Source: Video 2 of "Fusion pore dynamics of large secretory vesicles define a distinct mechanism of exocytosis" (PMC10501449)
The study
The authors film very large, glue-filled secretory vesicles in salivary glands dissected from third-instar Drosophila larvae and kept in culture. They perturb actin, myosin II and membrane-binding proteins and ask how the fusion pore, the opening between vesicle and apical cell surface, behaves.

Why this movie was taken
It shows example vesicles in glands treated with a mild dose (100 µM) of CK666, an inhibitor of the Arp2/3 complex, which nucleates branched actin. Rows are three separate example vesicles, each with the authors' abbreviated category label. Columns: LifeAct-Ruby (magenta, F-actin), Glue-GFP (green, vesicle cargo), merge. Images are super-resolution (SRRF) intensity projections from spinning-disk confocal data, 16 s apart. Each row has its own clock (mm:ss); zero, in the second frame, is the fusion of the followed vesicle. Clocks start at -00:16 and finish at 06:08 (top), 11:28 (middle) and 04:48 (bottom). Scale bars 1 µm; magnification differs between rows.

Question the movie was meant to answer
When Arp2/3 is mildly inhibited, what happens to a vesicle's shape, position, cargo and surrounding F-actin after it fuses?

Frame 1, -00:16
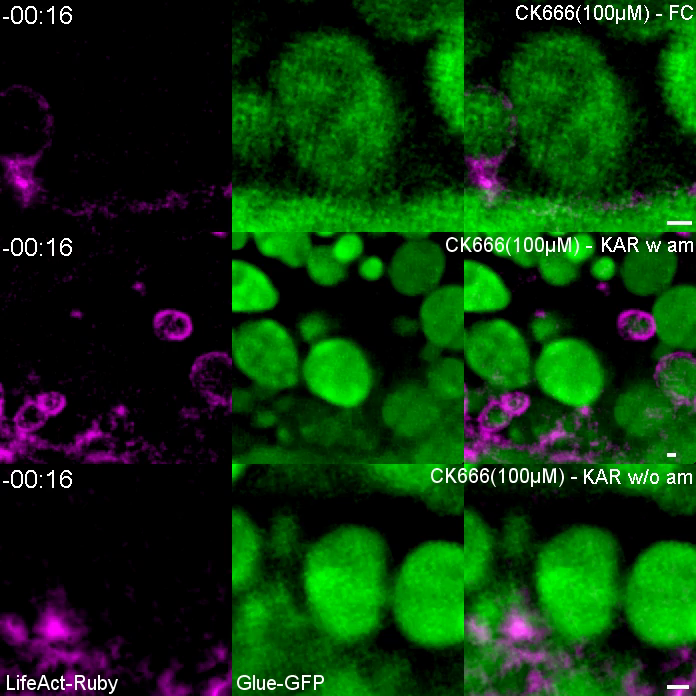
Each salivary gland cell packs mucin-like glue into vesicles several micrometres wide, which dock at the apical membrane and open a fusion pore into the lumen. In untreated glands, a fused vesicle normally acquires a coat of F-actin made by the formin Dia and by Arp2/3. Myosin II then squeezes and crumples the vesicle, expelling its viscous cargo while its membrane stays largely separate from the apical surface. Mild CK666 weakens the branched-actin part, testing whether the vesicle still follows that route. The labels probably mean full collapse into the apical membrane (FC) and kiss-and-run, where the pore reseals, with or without actomyosin (KAR w/w/o am).

The three followed vesicles are still intact, seconds before fusion. Each is rounded, packed with Glue-GFP and lacks a LifeAct shell, as expected before its membrane joins the apical surface. The top vesicle sits just above the glue-filled lumen, separated by a thin band of apical F-actin; the other two lie beside patchier apical actin. Some neighbours already wear F-actin shells, including one in the top row with dense actin at its apical base, so these have probably fused. Coat assembly is therefore not abolished at this dose, through residual Arp2/3, Dia or both.

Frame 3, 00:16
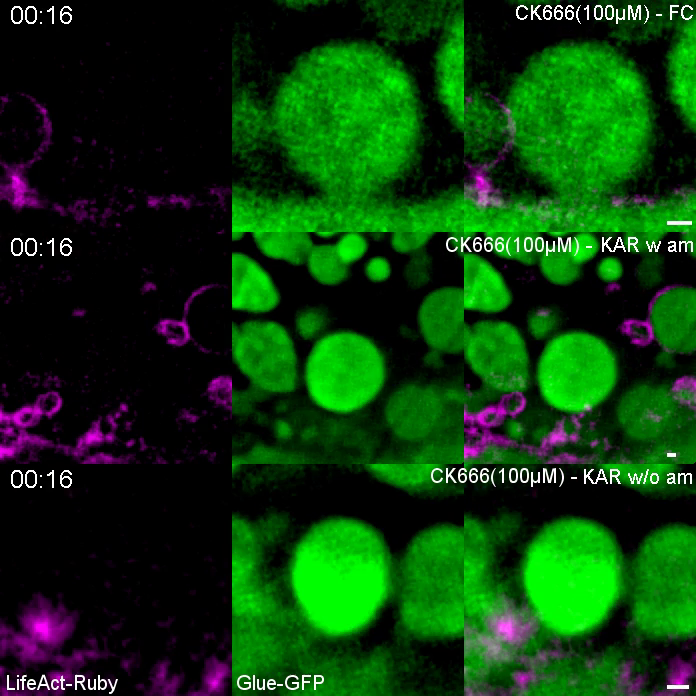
All three vesicles have now opened to the lumen and first respond as passive, swelling bags, before any actomyosin acts on them. Each widens and brightens in Glue-GFP within a single 16 s step at fusion. Probably water and ions enter through the pore and the cargo hydrates, apical membrane tension pulls the vesicle round, and neutralisation of the acidic interior relieves GFP quenching (glue-GFP is known to be quenched in acidified granules, PMC9813115). By 00:16 the middle vesicle is still widening but already dimming, fitting dilution. In the bottom vesicle the brightening is strongest on its apical side, fitting exchange through a pore there. That side was already brighter at -00:16, so its pore may have begun opening by then.

The top vesicle goes further: by 00:16 a neck of Glue-GFP about 2 µm wide joins it to the lumen, where the apical F-actin band has a gap, and its body has begun to shrink. Its pore is therefore probably widening and letting cargo out.

None of the three has a LifeAct shell yet. However, a neighbour in the middle row has just gained one, so vesicles in this gland can still recruit F-actin.

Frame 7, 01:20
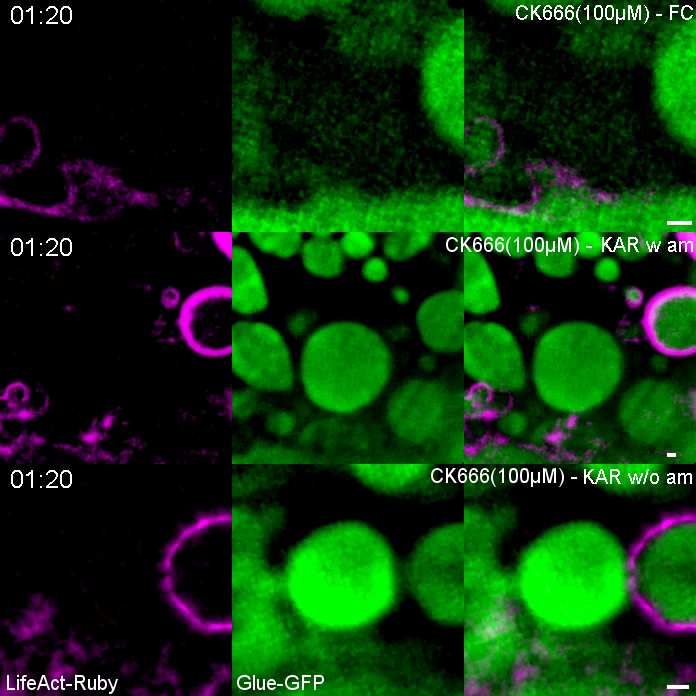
The top vesicle now collapses fully into the apical surface, while the other two keep their cargo. Its neck widens from about 2 µm at 00:16 to 3 µm at 00:48 as its body shrinks; by 01:04 it is an open dome, and by 01:20 its Glue-GFP has merged with the lumen. Sparse LifeAct outlines it only at 01:04, after most of the shrinkage, then folds down with it into the apical cortex. An actomyosin squeeze therefore probably did not start the collapse. More likely, nothing restrained the pore, and membrane tension drew the vesicle membrane into the surface.

The middle vesicle swells further, by about a fifth in width since fusion, and dims by over a third with no visible neck. The two changes roughly balance, so dilution by incoming water can explain most of the dimming, with little cargo lost. The bottom vesicle rounds up but soon stops growing and stays bright. Both remain uncoated after 80 s, although a neighbour of the bottom one gains a shell between 01:04 and 01:20, and one beside the middle vesicle thickens its own. Mild Arp2/3 inhibition thus leaves coat assembly varying from vesicle to vesicle.

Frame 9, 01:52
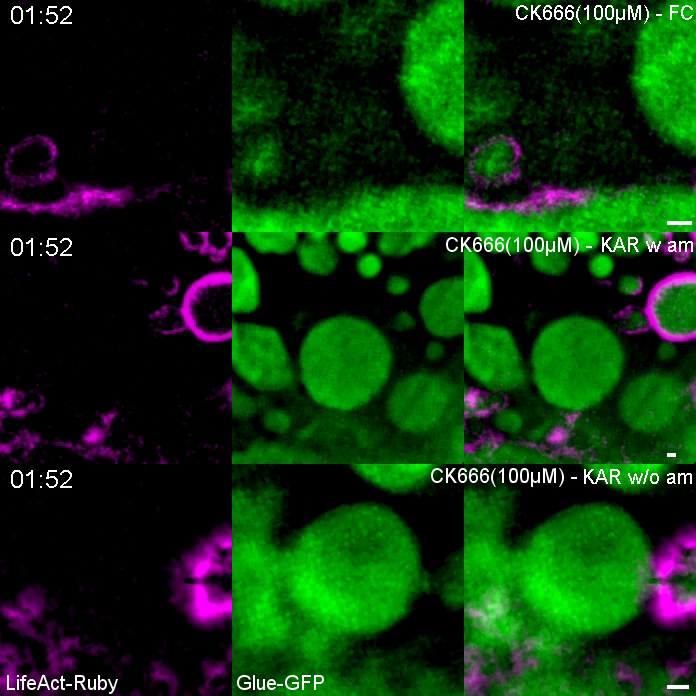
The bottom vesicle abruptly swells a second time, still without an F-actin shell. Its width had held nearly steady since 00:16, as if its first pore had closed or become very narrow, with no coat in sight. Between 01:36 and 01:52 it becomes about a fifth wider and its Glue-GFP dims sharply and turns patchy, brightest toward the lumen, where its edge blurs into the luminal glue. A step this sudden suggests a new opening that lets fluid in: probably a second fusion with the lumen. The coated neighbour offers another route. It crumples by 01:36 and is smaller by 01:52, its LifeAct shell thick and ragged and its Glue-GFP fading, and a faint Glue-GFP bridge reaches toward it. The two may have fused, so that its squeeze pushes dilute contents across, although overlapping blur could also produce the bridge.

Myosin II is the likely motor of the neighbour's contraction, so a coat assembled under mild CK666 can still deform a vesicle.

The top vesicle's remaining actin flattens into a dense apical patch by 01:52, completing its absorption. The middle vesicle stays round, uncoated and full, swelling only slightly, so fusion alone has not emptied it.

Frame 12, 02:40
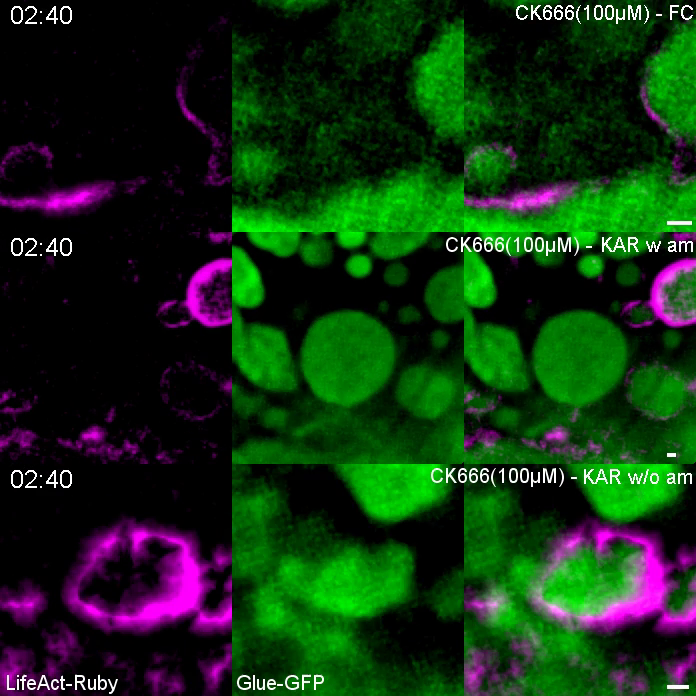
The bottom vesicle now follows its second swelling with a coat and a strong contraction. It is large and bare at 02:08, has a continuous thin LifeAct shell at 02:24, and by 02:40 is shrunken and crumpled inside a thick, infolded one. F-actin is densest on the side away from the lumen, and the remaining Glue-GFP tapers toward the lumen, so the squeeze probably drives cargo out through an open pore, with myosin II the likely motor. The coat comes more than two minutes after the first fusion but only about half a minute after the second swelling, close to the delay of roughly 30–50 s in untreated vesicles. It therefore probably answers the new opening. The label "w/o am" then fits the first, uncoated fusion, which apparently reclosed; in the authors' untreated example of this category, a vesicle likewise stays bare for minutes, swells again, then gains a coat and contracts.

The middle vesicle stays round and full, still swelling slightly, while the vesicle beside it gains a faint, patchy shell. In the top row, a large neighbour gains a partial F-actin coat at 02:40, suggesting it has recently fused, while the actin left by the collapsed vesicle stays in the apical cortex.

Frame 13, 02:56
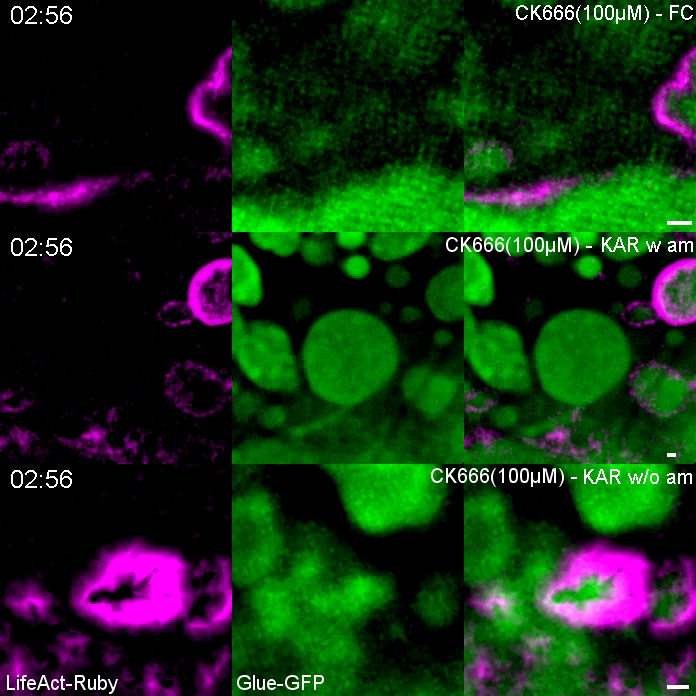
The bottom vesicle is squeezed almost shut. Its outer F-actin outline shrinks only modestly, but the space inside narrows to a branched slit and the Glue-GFP to a small, uneven remnant. This fits crumpling: the membrane probably folds inward with its actin instead of draining into the apical surface, so the layer looks thick, although projection of overlapping folds exaggerates this. Loss of cargo volume suggests the pore is still passing glue, so there is no sign yet that it has resealed.

In the top row, the large neighbour's thin coat becomes thick and kinked within 16 s, while its Glue-GFP shrinks and dims sharply. Strong contraction is therefore possible near the site where the followed vesicle collapsed, so the two outcomes coexist in this gland.

The middle vesicle remains bare and full, but a thin Glue-GFP strand now reaches its apical tip from the lumen side. This may be cargo in a narrow channel, hinting at a small open pore, though it could be an apical fold.

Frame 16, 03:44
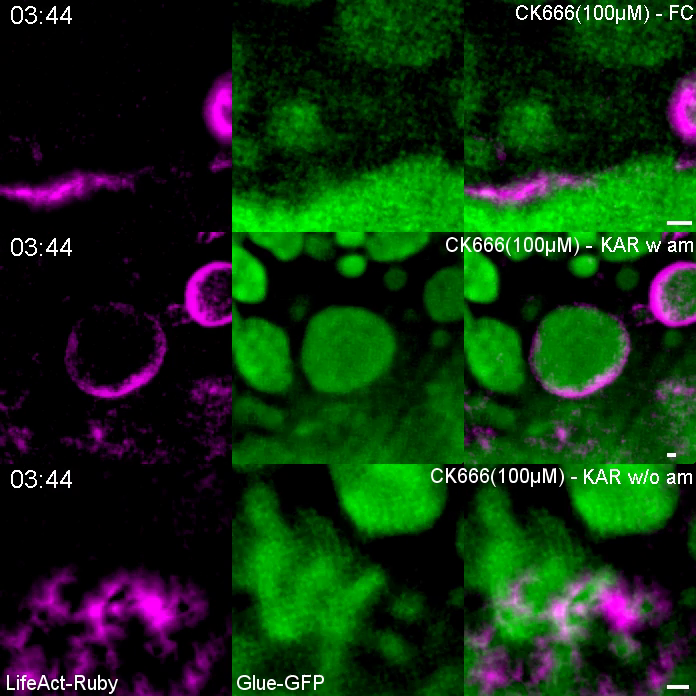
The middle vesicle finally recruits F-actin, more than three minutes after fusing. LifeAct appears as a faint apical streak at 03:12, thickens into an arc by 03:28 and nearly encircles the vesicle by 03:44, still densest toward the lumen. Its cues probably spread from the apical membrane through the pore, though apical actin could also extend along the vesicle. No new swelling precedes the coat: the vesicle's width has levelled off since about 02:08, so there is no sign that it reopened first. The vesicle remains full and only slightly flattened, so assembly precedes any strong squeeze. This coat fits its "w am" label.

In the bottom row, the followed vesicle's thick shell shrinks around a closing slit, then breaks into a ragged network by 03:44, suggesting that squeezing is ending and actin is disassembling. Little separate cargo remains, so the squeeze probably emptied it, but whether this pore later reseals cannot be judged.

Beside the middle vesicle, the thinly coated neighbour shrinks into a diffuse actin patch as its Glue-GFP disappears, so even a sparse coat can accompany emptying.

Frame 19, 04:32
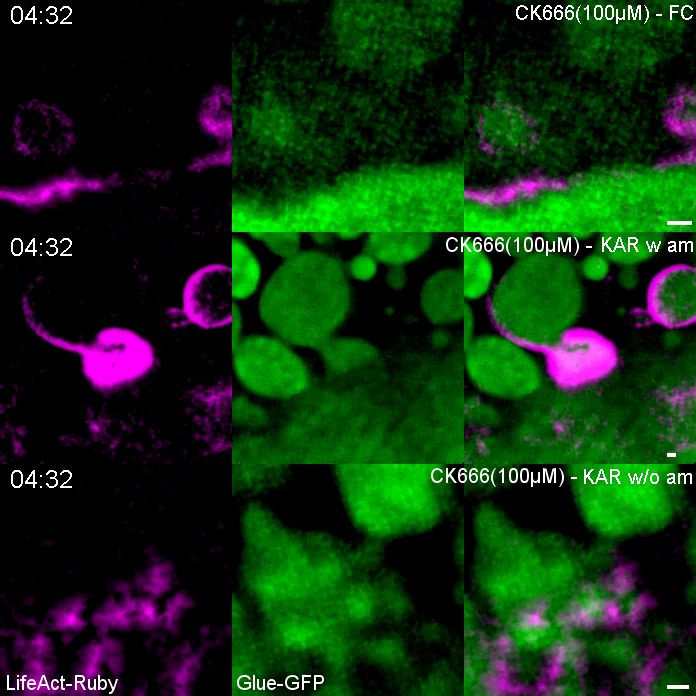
The middle vesicle's actomyosin now contracts hard, but drives cargo back into the cell instead of out to the lumen. Its LifeAct coat thickens by 04:00 as a small Glue-GFP bulge appears on the side away from the lumen. By 04:16 the coated part shrinks while the bulge swells, and by 04:32 a dense actin clump is joined by a Glue-GFP neck to a mostly bare sphere nearly as wide as the original vesicle. Similar size and brightness suggest most cargo was transferred, so the pore is probably closed or too narrow for the viscous glue; the earlier strand at its tip was not evidence of effective release. The membrane probably ballooned through a weak spot in the coat, with one thin actin arc trailing along it, although fusion with a small vesicle behind it is possible.

In the top row, a small dim vesicle gains a faint shell. In the bottom row, the actin network fades further, fitting disassembly.

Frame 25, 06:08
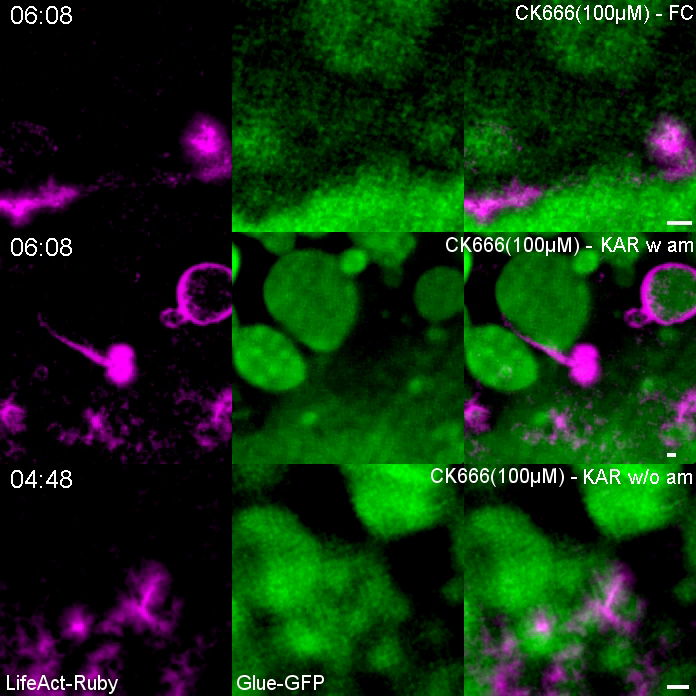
The middle vesicle's cargo has now separated from the contracting actin and stays inside the cell. The Glue-GFP neck is gone by 04:48; the actin clump then compacts more slowly into a small knot with no visible cargo, while the large, nearly bare body stays full and tapers toward it. The knot is probably collapsed membrane and actomyosin around a closed pore, still pulling on the body through a thinning actin tail. This supports kiss-and-run with actomyosin, although neither pore closure nor membrane scission is resolved. Contraction here failed as secretion because its force moved glue inward.

The large coated vesicle beside it holds a steady width and keeps its cargo over this interval, so a coat alone does not guarantee a prompt squeeze. In the top row, the neighbour at the apical surface contracts into a dense clump, while the small dim vesicle's shell fades without obvious squeezing.

The bottom row ends at 04:48 with fragmented actin and no distinct vesicle, consistent with emptying after its second swelling. The surrounding Glue-GFP is ambiguous, so how completely it emptied is unclear.

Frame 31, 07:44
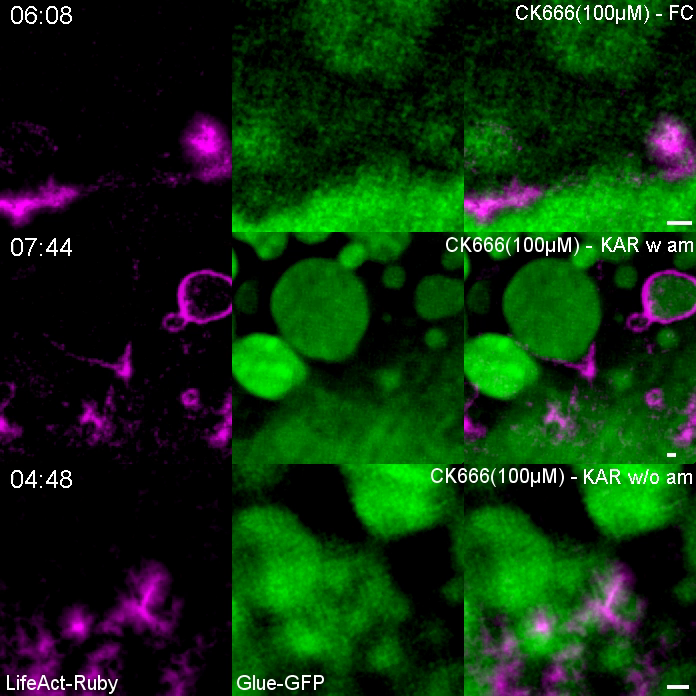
The middle vesicle is settling into a retained, cargo-filled compartment as its actomyosin disassembles. Its actin knot wanes from a dense ball to a thin spike and the tail fades, while the Glue-GFP body stays full and rounds up, keeping only a small corner near the spike. Pull on its membrane has probably eased. No lasting new coat forms on it, which fits a resealed pore, though closure remains unresolved.

The same gland still runs a fast coat cycle. Near the lumen, a small Glue-GFP-containing vesicle gains an F-actin ring at 06:40; the ring is thick by 06:56, then shrinks steadily as its cargo signal disappears, probably by secretion. The failure is thus vesicle-specific.

The bright vesicle beside the followed one projects a blunt tip toward the lumen by 06:56, and between 06:56 and 07:44 its Glue-GFP brightens by about a quarter and looks less mottled. It remains uncoated and does not yet widen. A rise in its internal pH, perhaps through a very narrow first pore, would explain brightening without swelling.

The large coated neighbour now slowly narrows, losing about a seventh of its width while its cargo stays about as bright. This may be weak contraction, although the vesicle could also be moving partly out of the imaged depth.

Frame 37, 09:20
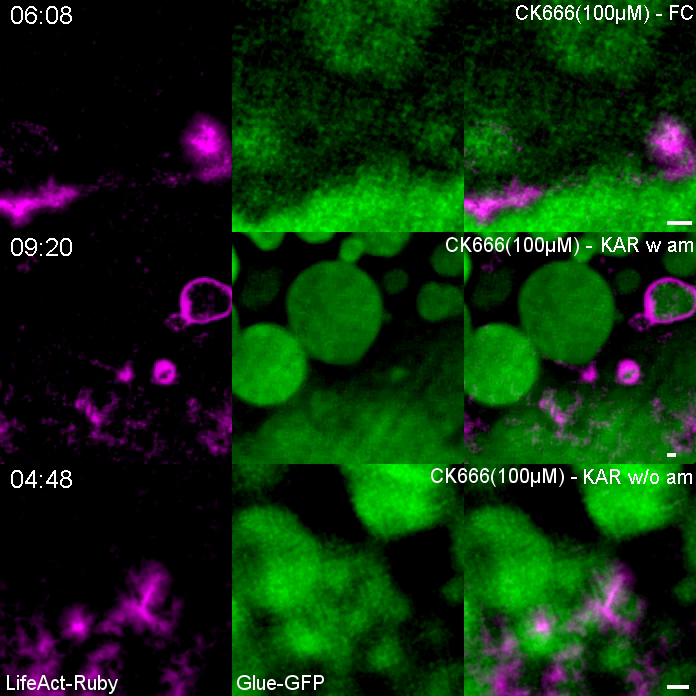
The gland now shows a fast, successful secretory cycle right beside the failed one. A small vesicle between the followed body and the lumen enlarges and brightens by 08:48, as expected on fusion, and already wears a thin F-actin ring. By 09:04 the ring is thick and tightening, and by 09:20 it is a compact knot around a trace of Glue-GFP. Coating and emptying thus take about half a minute here, against minutes for the followed vesicle; small size may help.

The followed vesicle stays full, bare and nearly round, while its spike shrinks to a small actin remnant clear of the body. It is probably no longer under tension, consistent with a resealed compartment.

The bright neighbour loses its blunt tip, rounds up and swells from 08:32, then dims from 08:48, without a continuous coat. This supports water entry through a pore that opens fully only now, more than a minute after its brightening began.

The large coated vesicle narrows further until about 08:32, to roughly seven tenths of its width at 06:08, then stops. Its remaining cargo keeps its brightness, so it has at most lost part of its contents slowly, unlike the small vesicle.

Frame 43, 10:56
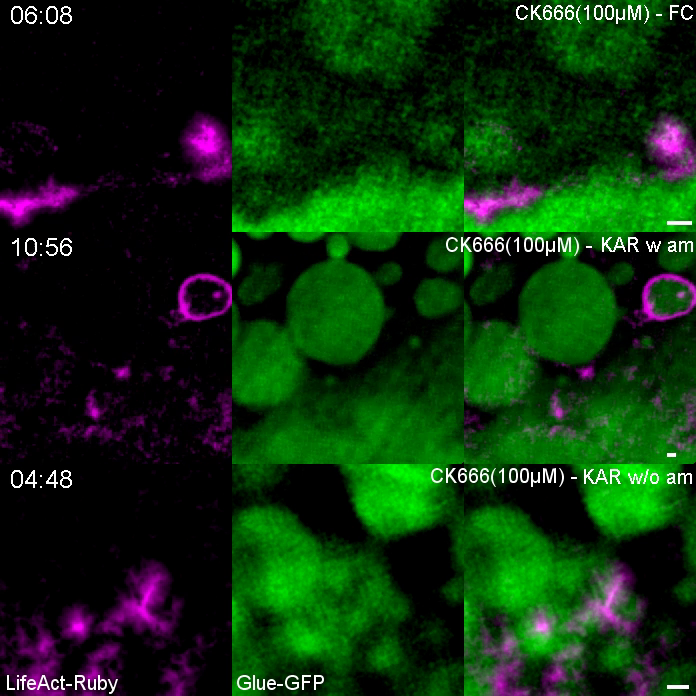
The uncoated neighbour keeps exchanging with the lumen while the followed vesicle stays closed off. The neighbour's Glue-GFP keeps dimming after 09:20 without the vesicle shrinking, then levels off from about 10:24 at nearly the brightness of the secreted glue, and by 10:56 its lumen-facing edge blurs into that glue. Bleaching is unlikely, because the followed body beside it barely changes. An open pore is probably letting in water and leaking cargo until its contents resemble the lumen, with no contraction to empty it. Sparse LifeAct speckles over it at 10:56 could be early recruitment, but they do not form a coat.

The followed vesicle remains full, round and bare. This supports resealing, although stable brightness could also mean its contents have already equilibrated through a narrow pore. Its small actin remnant persists nearby.

The small vesicle's F-actin knot fades within about a minute of tightening, so coat disassembly here promptly follows emptying. The large coated vesicle holds its reduced width and its remaining cargo; a LifeAct spot inside its ring from 10:40 may be a local infolding or actin projected from above.

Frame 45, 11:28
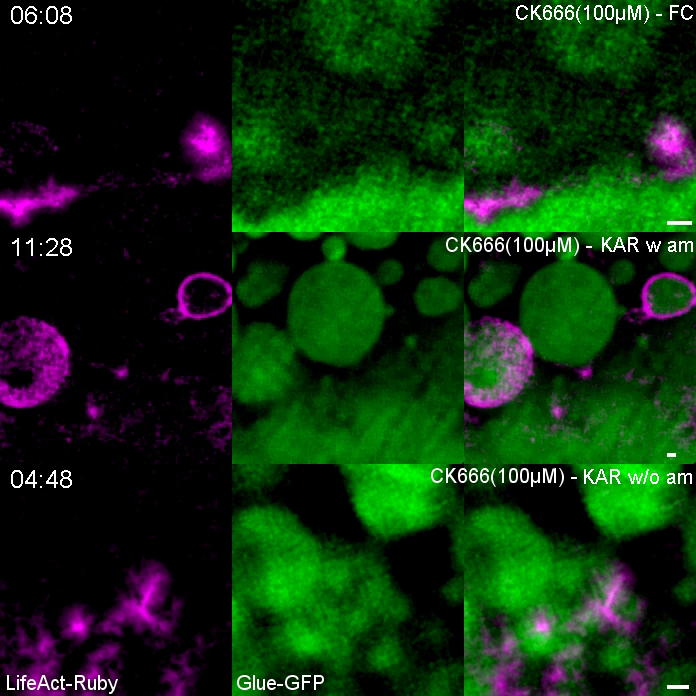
The uncoated neighbour finally assembles its actin coat, so the sparse LifeAct speckles at 10:56 were probably early recruitment. By 11:12 F-actin covers most of its surface as a fine mesh, and by 11:28 the mesh is much denser, leaving a shrinking bare patch on the lower, lumen-facing half. The mesh thickens across most of the surface together, unlike the apical-first coat of the followed vesicle, which suggests that nucleators such as Dia and residual Arp2/3 were recruited broadly. The gap may be the last area to fill or lie near the pore. Coating comes over two minutes after swelling began, so the delay is not unique to the followed vesicle. The neighbour has not clearly shrunk, so the movie ends before showing whether myosin II will squeeze it.

The followed vesicle ends full, round and bare, consistent with resealing after kiss-and-run. The large coated vesicle holds its narrowed width and its remaining cargo to the end; the spot inside its ring fades, arguing against a lasting infolding.

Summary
Salivary gland cells secrete glue by opening a pore between a giant vesicle and the lumen, then, in untreated glands, squeezing the vesicle with actomyosin. Under mild CK666, all three followed vesicles swelled and brightened within 16 s at fusion while uncoated, probably as water entered.

Their fates then diverged. The top vesicle's neck widened from 00:16, and by 01:20 it had merged with the apical surface, with only sparse F-actin appearing at 01:04. The bottom vesicle stopped growing after 00:16 and stayed bare, swelled abruptly again at 01:52, gained a coat at 02:24, crumpled by 02:40 and lost most separate cargo by 03:44. The middle vesicle stayed full, coated from its apical side at 03:12–03:44, then contracted so that its cargo ballooned into the cell by 04:32 and separated from the actin by 04:48. It remained bare and round, about 1.4 times its starting width, until 11:28. Neighbours also varied: some coated and emptied quickly, while one kept a shell for eleven minutes and narrowed only slowly.

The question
After fusion under mild Arp2/3 inhibition, the movie shows three fates. One vesicle flattened into the apical surface and released its cargo with little F-actin (00:16–01:20), a full collapse. Another received a late coat, yet moved inward and kept its cargo (03:12–04:48, then to 11:28), supporting kiss-and-run with actomyosin. The third swelled without a coat and held its size (00:16–01:36), then swelled again and was coated and squeezed (01:52–03:44). This fits a first kiss-and-run without actomyosin, followed by a second opening that ended in crumpling. Coats therefore still form and contract, but their timing and effect vary. Pore closure and reopening are inferred. The authors' untreated movie contains the same three categories, so the drug need not create them, and without counts this movie cannot show how CK666 changes their frequencies.

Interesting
1. The middle vesicle's contraction pushed cargo inward (04:00–04:48). The pore may close or narrow before the squeeze, so membrane balloons through a weak spot in the coat. I am confident of the displacement, but not of the pore state; an untreated vesicle in the authors' kiss-and-run example bulges inward too. A membrane marker plus dextran in the lumen would test resealing and scission.

2. The large neighbour in the middle row kept an F-actin shell from 00:16 to 11:28. It narrowed by about a sixth by 02:40, held steady, then narrowed by over a quarter between 06:08 and 08:32, while its remaining cargo kept its brightness during that second step. It may be nearly stalled, with weak myosin II or a narrow pore; the authors describe stalled, coated vesicles with narrow pores at a higher CK666 dose. Some narrowing could be movement out of the imaged depth. Tagged myosin light chain with luminal dextran in three dimensions would separate these.

3. The bottom vesicle's coat came over two minutes after its first fusion but about half a minute after its second swelling, so the second opening probably triggered it. It may have opened to the lumen or to its squeezed neighbour; in other work, losing F-actin allows fused vesicles to fuse with each other (PMC4686765). By contrast, coating was delayed over two to three minutes in the middle vesicle and a neighbour that swelled from 08:32, with no second swelling seen. Luminal dextran would show when each pore opens, and PI(4,5)P2 and Rho1 sensors whether coat cues are delayed.

